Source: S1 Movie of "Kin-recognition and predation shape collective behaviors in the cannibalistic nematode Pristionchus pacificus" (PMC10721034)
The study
The authors mix strains of the nematode Pristionchus pacificus, which can attack other nematodes, and ask whether relatedness between strains affects how the worms group. The strains come from a high-altitude site on La Reunion Island, and each is known to form groups when cultured alone.

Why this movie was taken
It shows a pairwise assay of two wild-type strains that are distantly related, RSA075 (yellow) and RSB001 (red). Young adults are stained beforehand with fluorescent vital dyes (CellTracker Green BODIPY or Orange CMRA), so colour reports strain only. In the standard assay, 60 worms of each strain are put on an agar plate with a 70 µl lawn of E. coli OP50 and left for 3 h at 20°C in the dark before imaging. Worms count as an aggregate when two or more touch along 50% of their body length. Single fluorescence view; no clock or scale bar is visible, and the frame interval and the filming time within the assay are not stated.

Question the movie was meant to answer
How do worms of the two strains move, make contact and group, or not, when they share a plate?

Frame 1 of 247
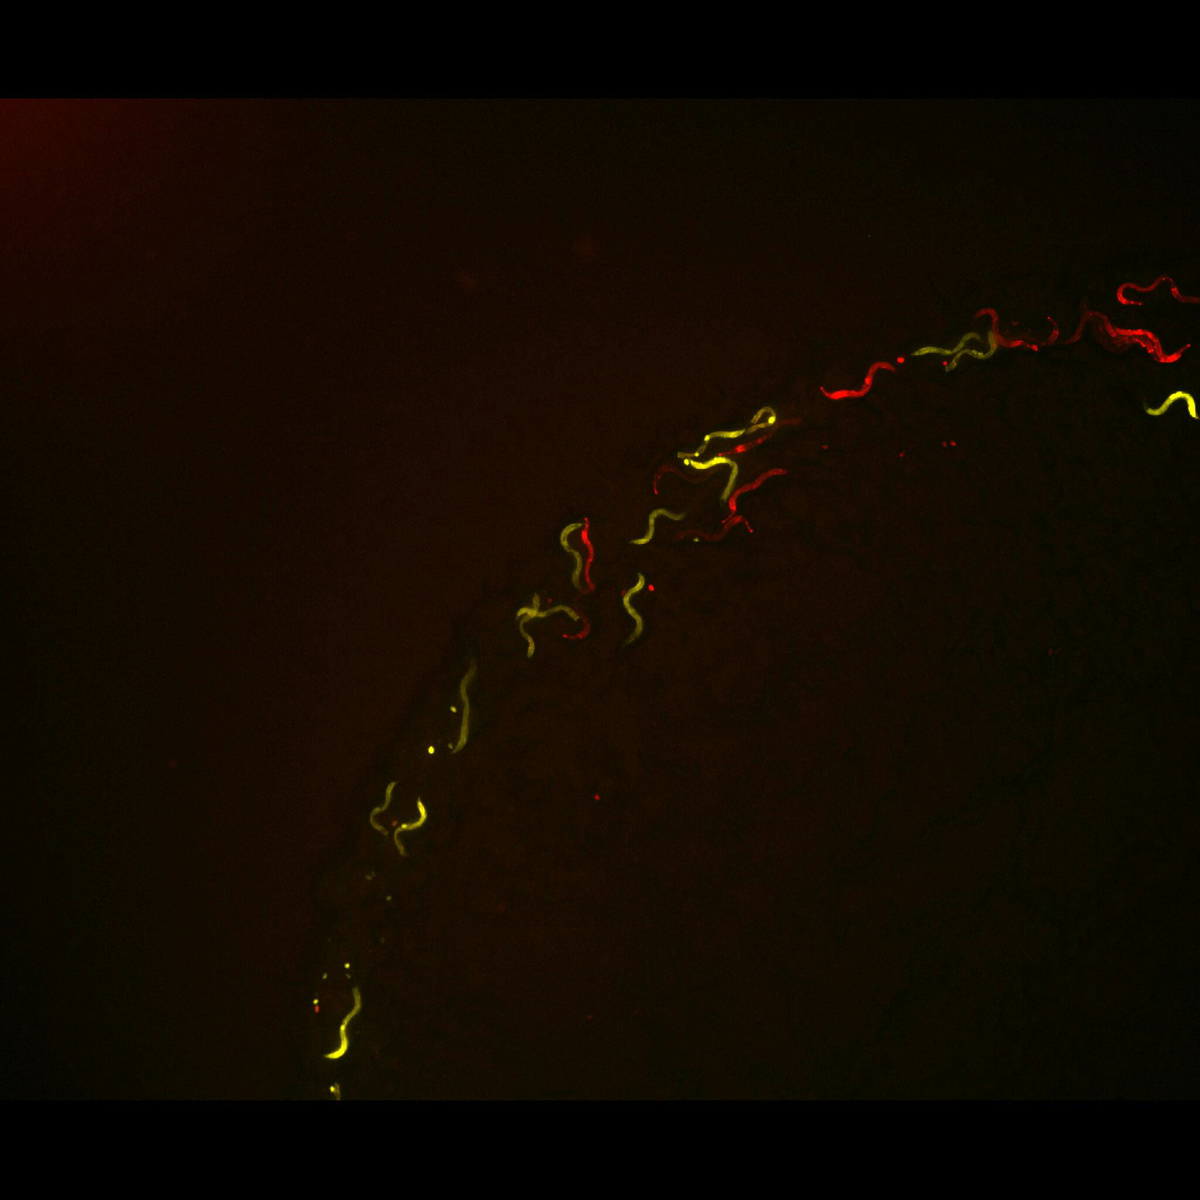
These are young adult *Pristionchus pacificus*, predatory nematodes that also graze bacteria, crawling by waves of alternating dorsal and ventral muscle contraction. A worm senses its neighbours mainly at close range, through its head sensory endings and by touch, so grouping depends on whether it stays or backs away after contact. In *C. elegans*, aggregation and gathering at the lawn border are tied to oxygen sensing, since dense bacteria lower local oxygen. RSB001 itself clumps and borders strongly, and oxygen level regulates its bordering [PMC5730589], so a similar cue probably acts here. A neighbour can also be a biter: *P. pacificus* attacks its own species but spares close relatives [PMC12867699]. The experiment asks whether RSA075 and RSB001, each social alone, will still group together.

Both strains are now strung along one arc, probably the thick edge of the OP50 lawn, with almost no worms on either side, so they share an attraction to this zone. They are not fully mixed: RSA075 dominates one end of the arc and RSB001 is denser at the other. Contacts are small and loose. One RSA075 and one RSB001 lie side by side mid-arc, a few worms of both strains overlap nearby, and several RSB001 bundle at their end. A single frame cannot show whether these contacts last. The small bright dots are possibly eggs or shed dye.

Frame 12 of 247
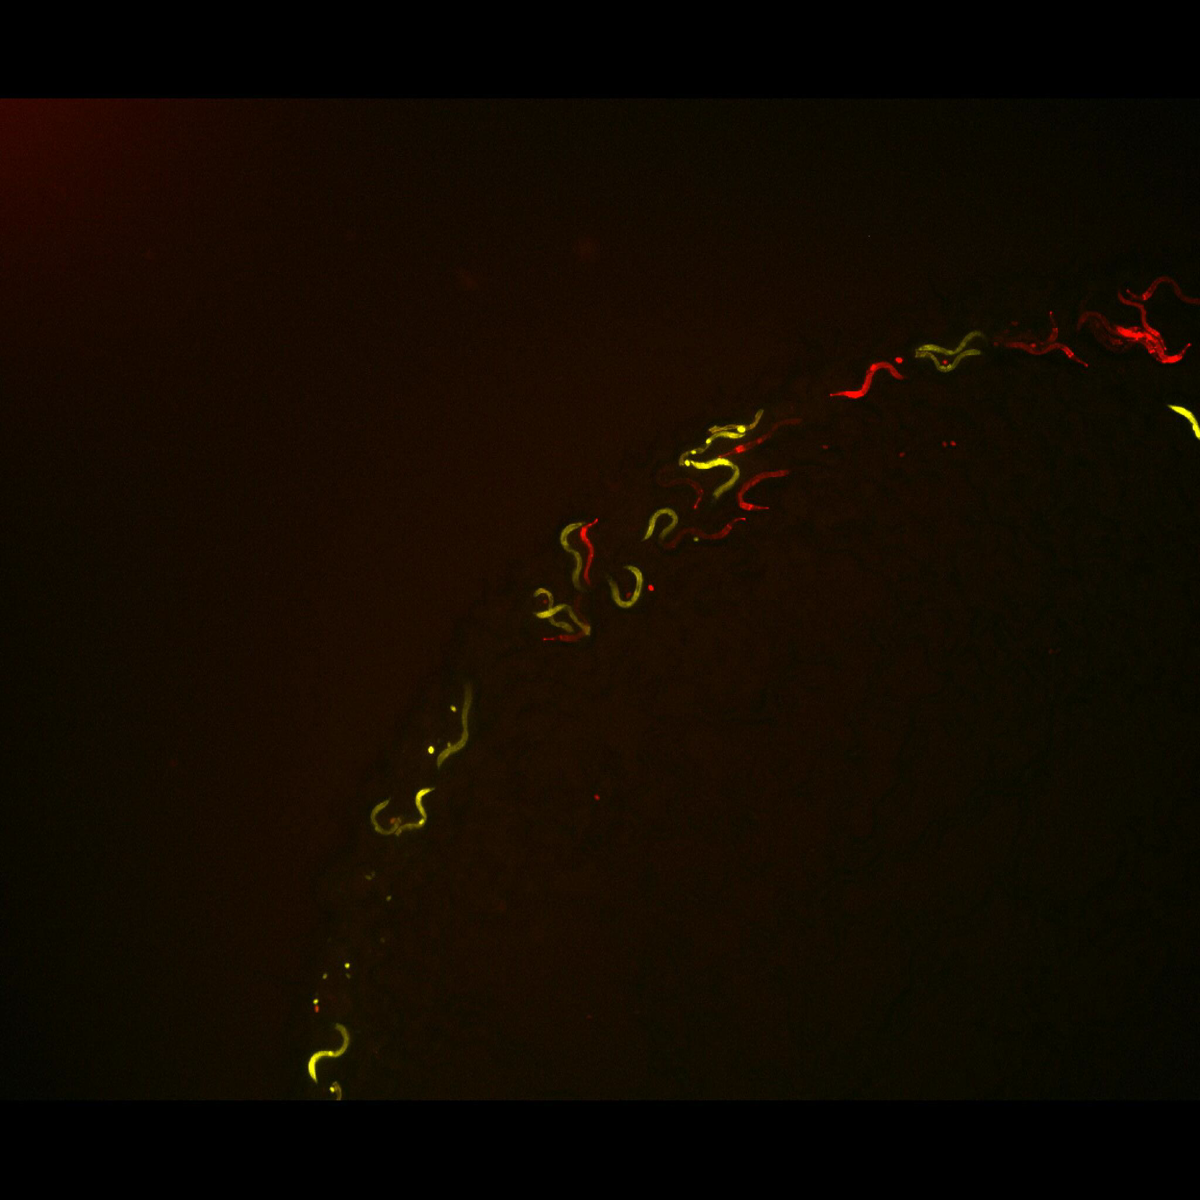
The worms are dwelling rather than roaming: most keep bending, curling or shuffling, yet few travel far along the arc. In *C. elegans*, such slow, turn-rich movement accompanies feeding on good food, which fits grazing on a thick lawn edge, so crowding here may owe as much to food as to mutual attraction.

Contacts change at different rates. The mixed pair mid-arc stays side by side, so touching the other strain does not always trigger retreat. Farther along, two RSA075 stay close together while the overlap with neighbouring RSB001 opens into a gap, and another RSB001 swings one end of its body into its own strain's bundle. Same-strain contact is not always kept either: two mid-arc RSA075 come nearly end to end, then bend apart. A lone RSA075 inside the arc coils tightly and reopens, probably a reorienting turn, without joining a group. These few encounters show no clear strain preference yet.

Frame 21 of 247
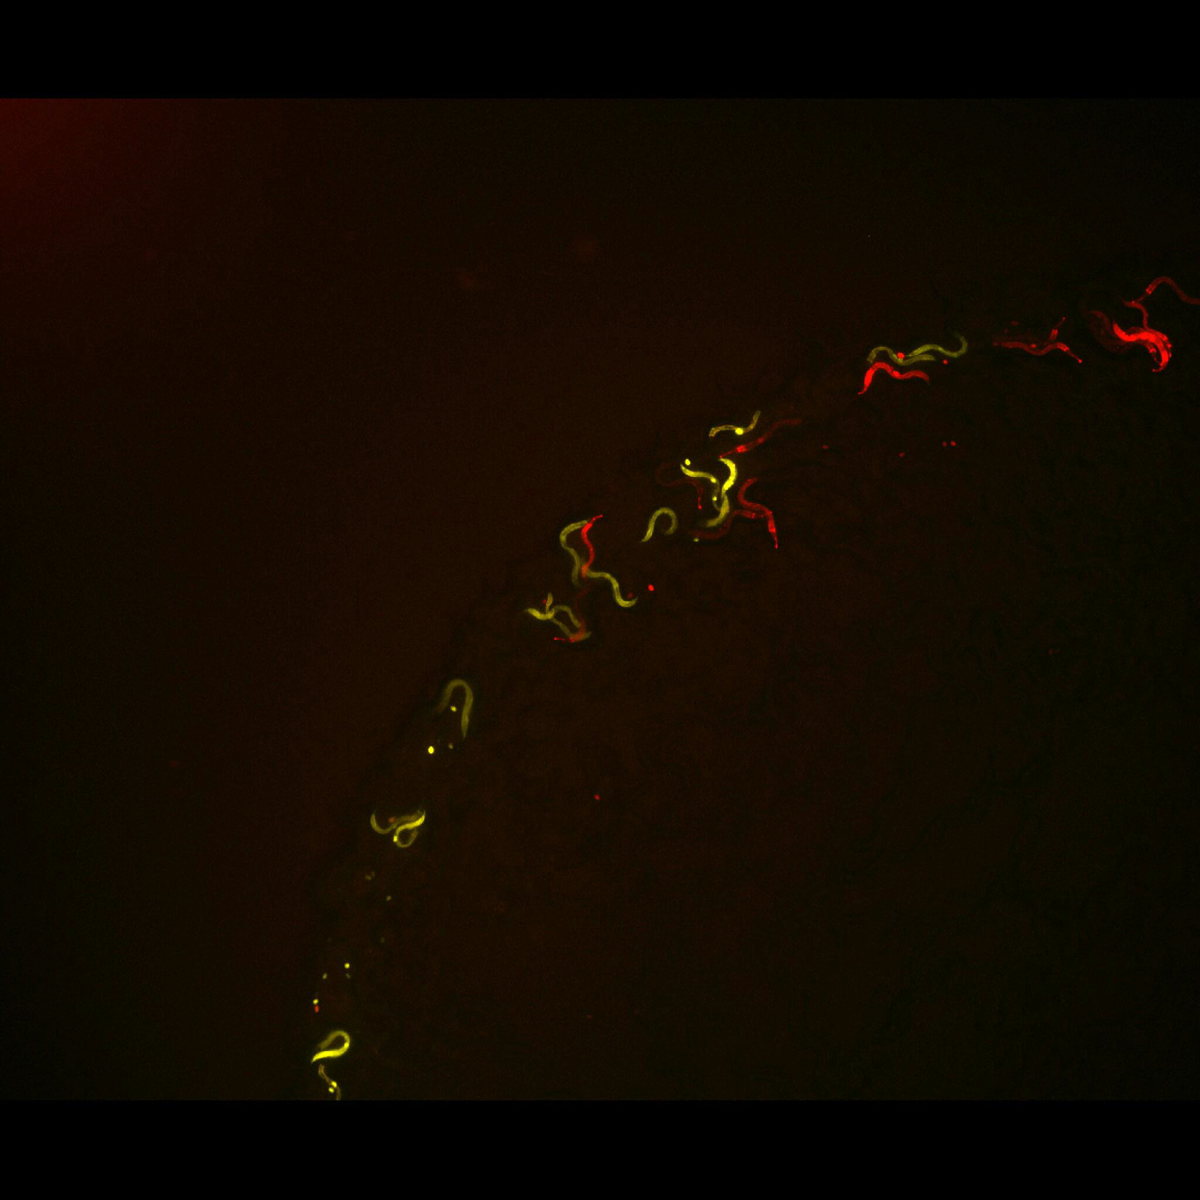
Both strains are still dwelling at the probable lawn edge, and short bending movements are enough to make new contacts because the worms are confined to a narrow strip. Toward the RSB001-rich end, two RSA075 slide along each other and toward a lone RSB001, which shifts the opposite way until it lies along their flank. Neither strain recoils, so a distantly related neighbour is at least tolerated for now; passing while grazing could produce the same contact.

Same-strain grouping also tightens: the RSB001 bundle draws into a more parallel, curved sheaf, which suggests its members adjust posture to one another, and two RSA075 at the other end fold over each other. Mid-arc, a curled RSA075 opens out and reaches the persistent mixed pair, but touches mainly at one end, short of the 50% criterion. Another RSA075 leaves the view beside the RSB001 bundle without joining it. Both mixing and same-strain grouping therefore remain possible.

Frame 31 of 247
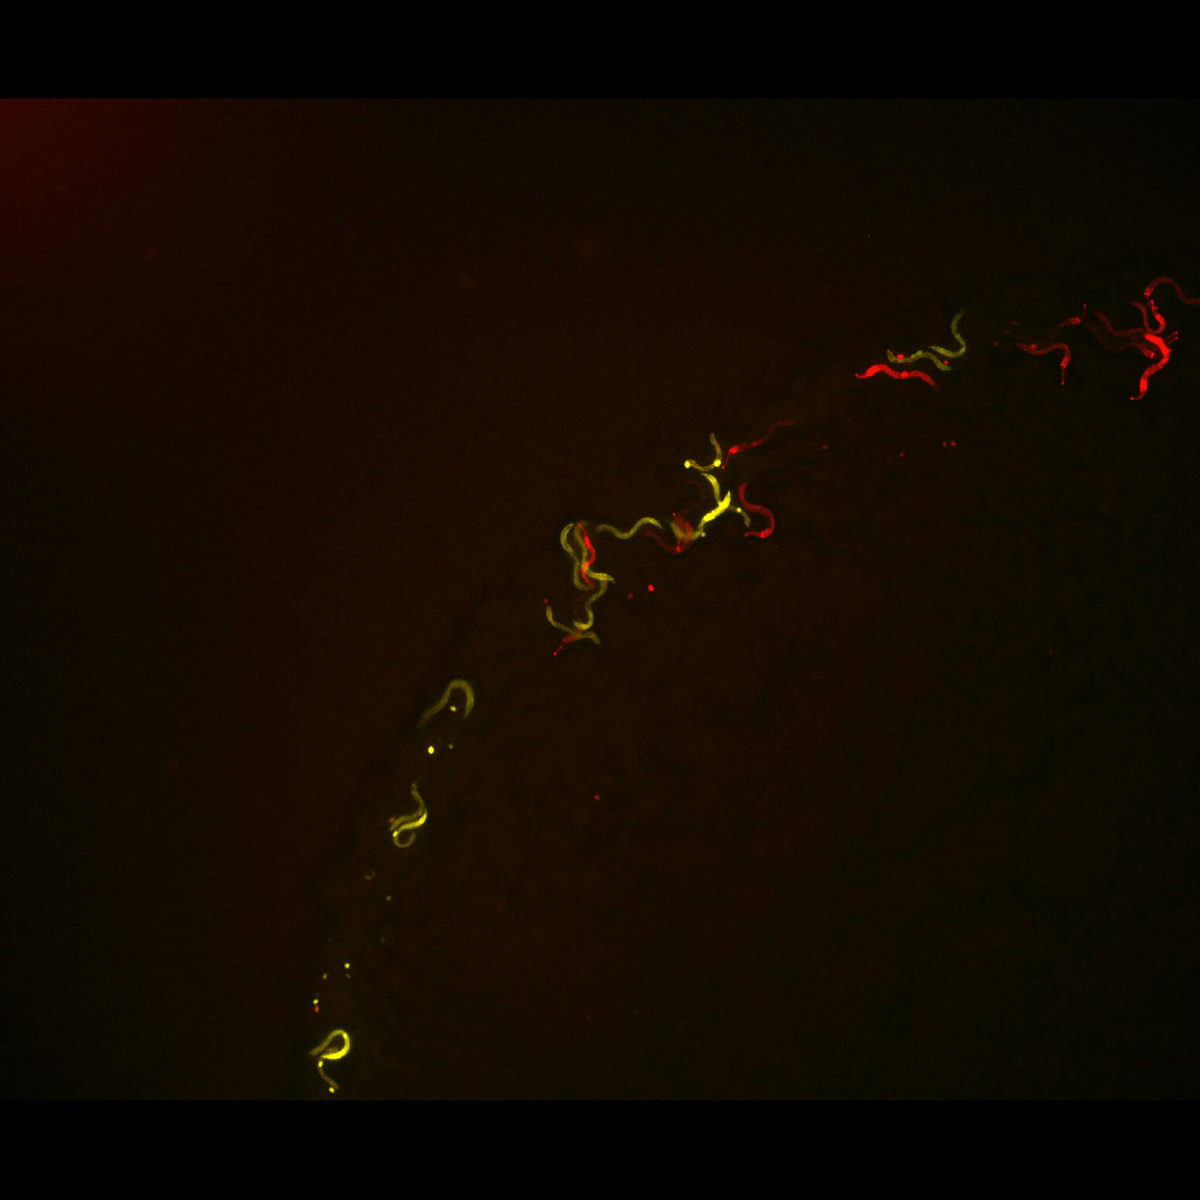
Short reorienting movements are now linking separate mid-arc groups into a loose mixed chain, without any worm travelling far. The lone RSA075 between two groups coils tightly, then opens out and bridges the gap between the persistent mixed pair and the cluster farther along. On the pair's other side, another RSA075 bends back toward a small group containing both strains. The mixed pair still holds, which strengthens the case for tolerance, but many of the new links are end-to-end or crossing contacts that miss the 50% criterion.

Same-strain contacts also shift. An RSA075 at the lawn's outer side curls in toward its own strain's cluster, while the RSB001 sheaf splays open, its members still meeting near the centre. The sheaf's tightening was therefore transient and is weak evidence for coordinated posture. The RSB001 beside two RSA075 stays close as one of them bends an end away. Food probably keeps worms dwelling here while touch is repeatedly made and released; attraction to kin is not yet distinguishable.

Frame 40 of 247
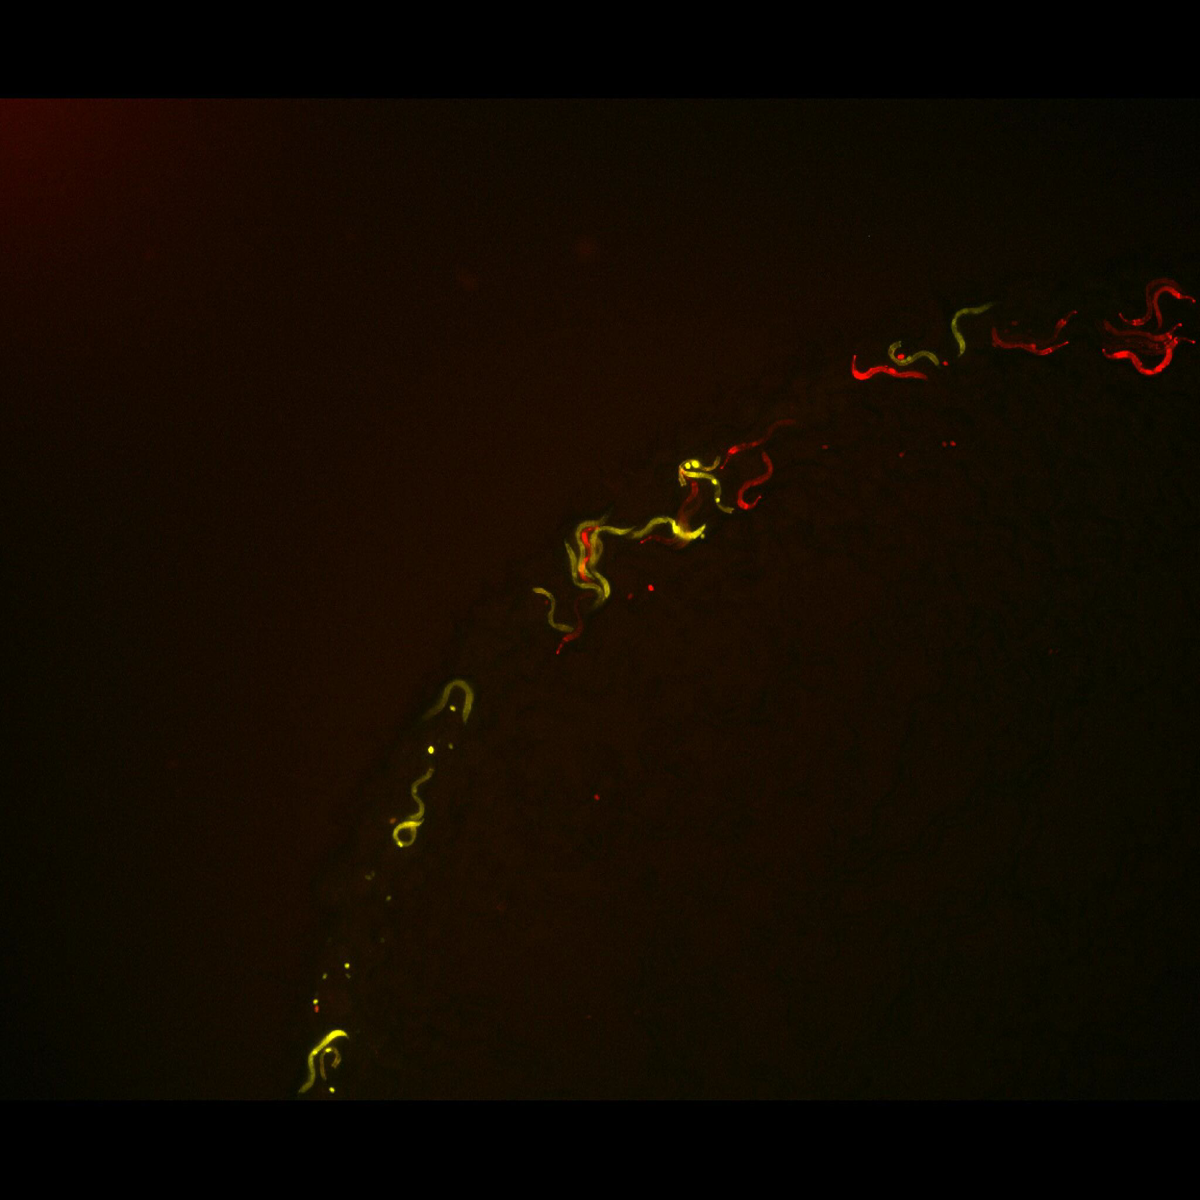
The worms are exchanging partners over short distances, so groups persist while their membership changes. Mid-arc, the RSA075 that had been bending between groups slides up against the long-lived mixed pair. RSB001 now appears flanked by RSA075 along much of its length, probably meeting the 50% criterion and leaving the small neighbouring group one worm poorer. This is the strongest sign yet that the two strains can share an aggregate.

Same-strain bonds prove no firmer. The RSA075 cluster farther along divides: one member slides back to overlap the end of the bridging RSA075, while another draws toward the curled RSA075 on the outer side. An RSB001 beside them shifts away from that cluster and nearer its own strain. Toward the RSB001-rich end, two RSA075 separate; one stays with its RSB001 neighbour as the other extends toward more RSB001 without clear overlap. Local grazing movements plus tolerance could explain this turnover without kin choice.

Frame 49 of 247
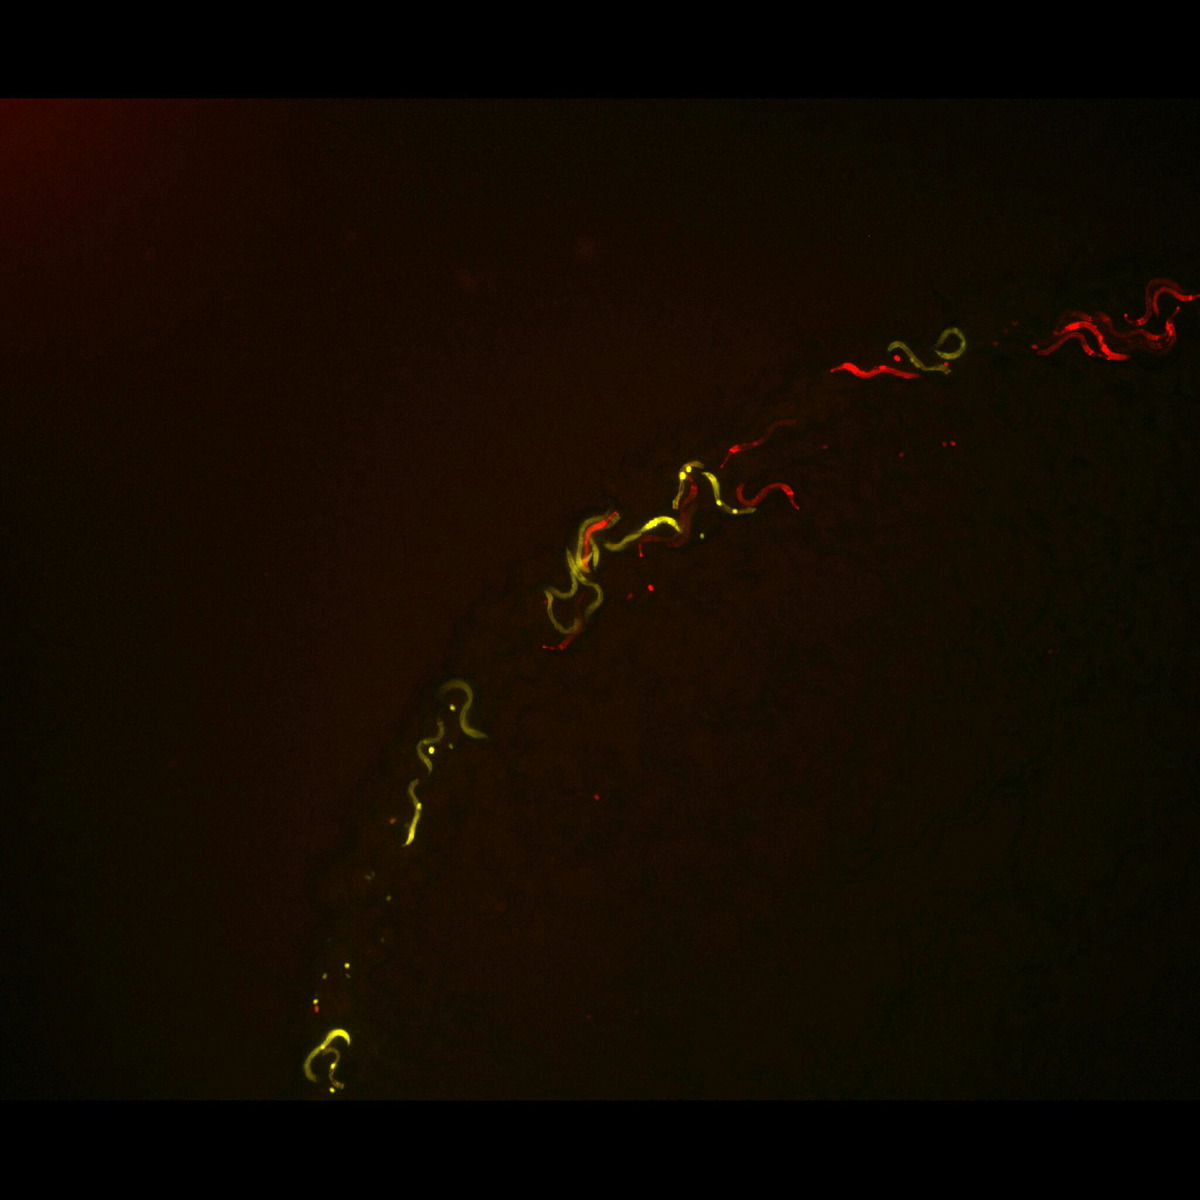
Local sorting by strain appears at the RSB001-rich end, because worms of both strains make short shifts toward their own kind. A bright RSB001 slides out of its bundle and in between two overlapping RSB001 beside it, until all three lie largely parallel, probably meeting the 50% criterion. Meanwhile the RSA075 that had extended toward those two withdraws, curls and rejoins the other RSA075, so a gap opens between strains. The retreat starts before the bright RSB001 arrives, so that worm did not displace it; kin preference, avoidance after head contact or an ordinary reversal all remain possible.

Mid-arc argues against a strict rule. RSB001 is still flanked by RSA075, although one of these partners slides partly away toward a small RSA075 and the bridging RSA075 pulls back. Nearby, an RSB001 uncurls but keeps end contact with an RSA075. Toward the RSA075-rich end, two RSA075 slide apart, so kin contact is not binding either.

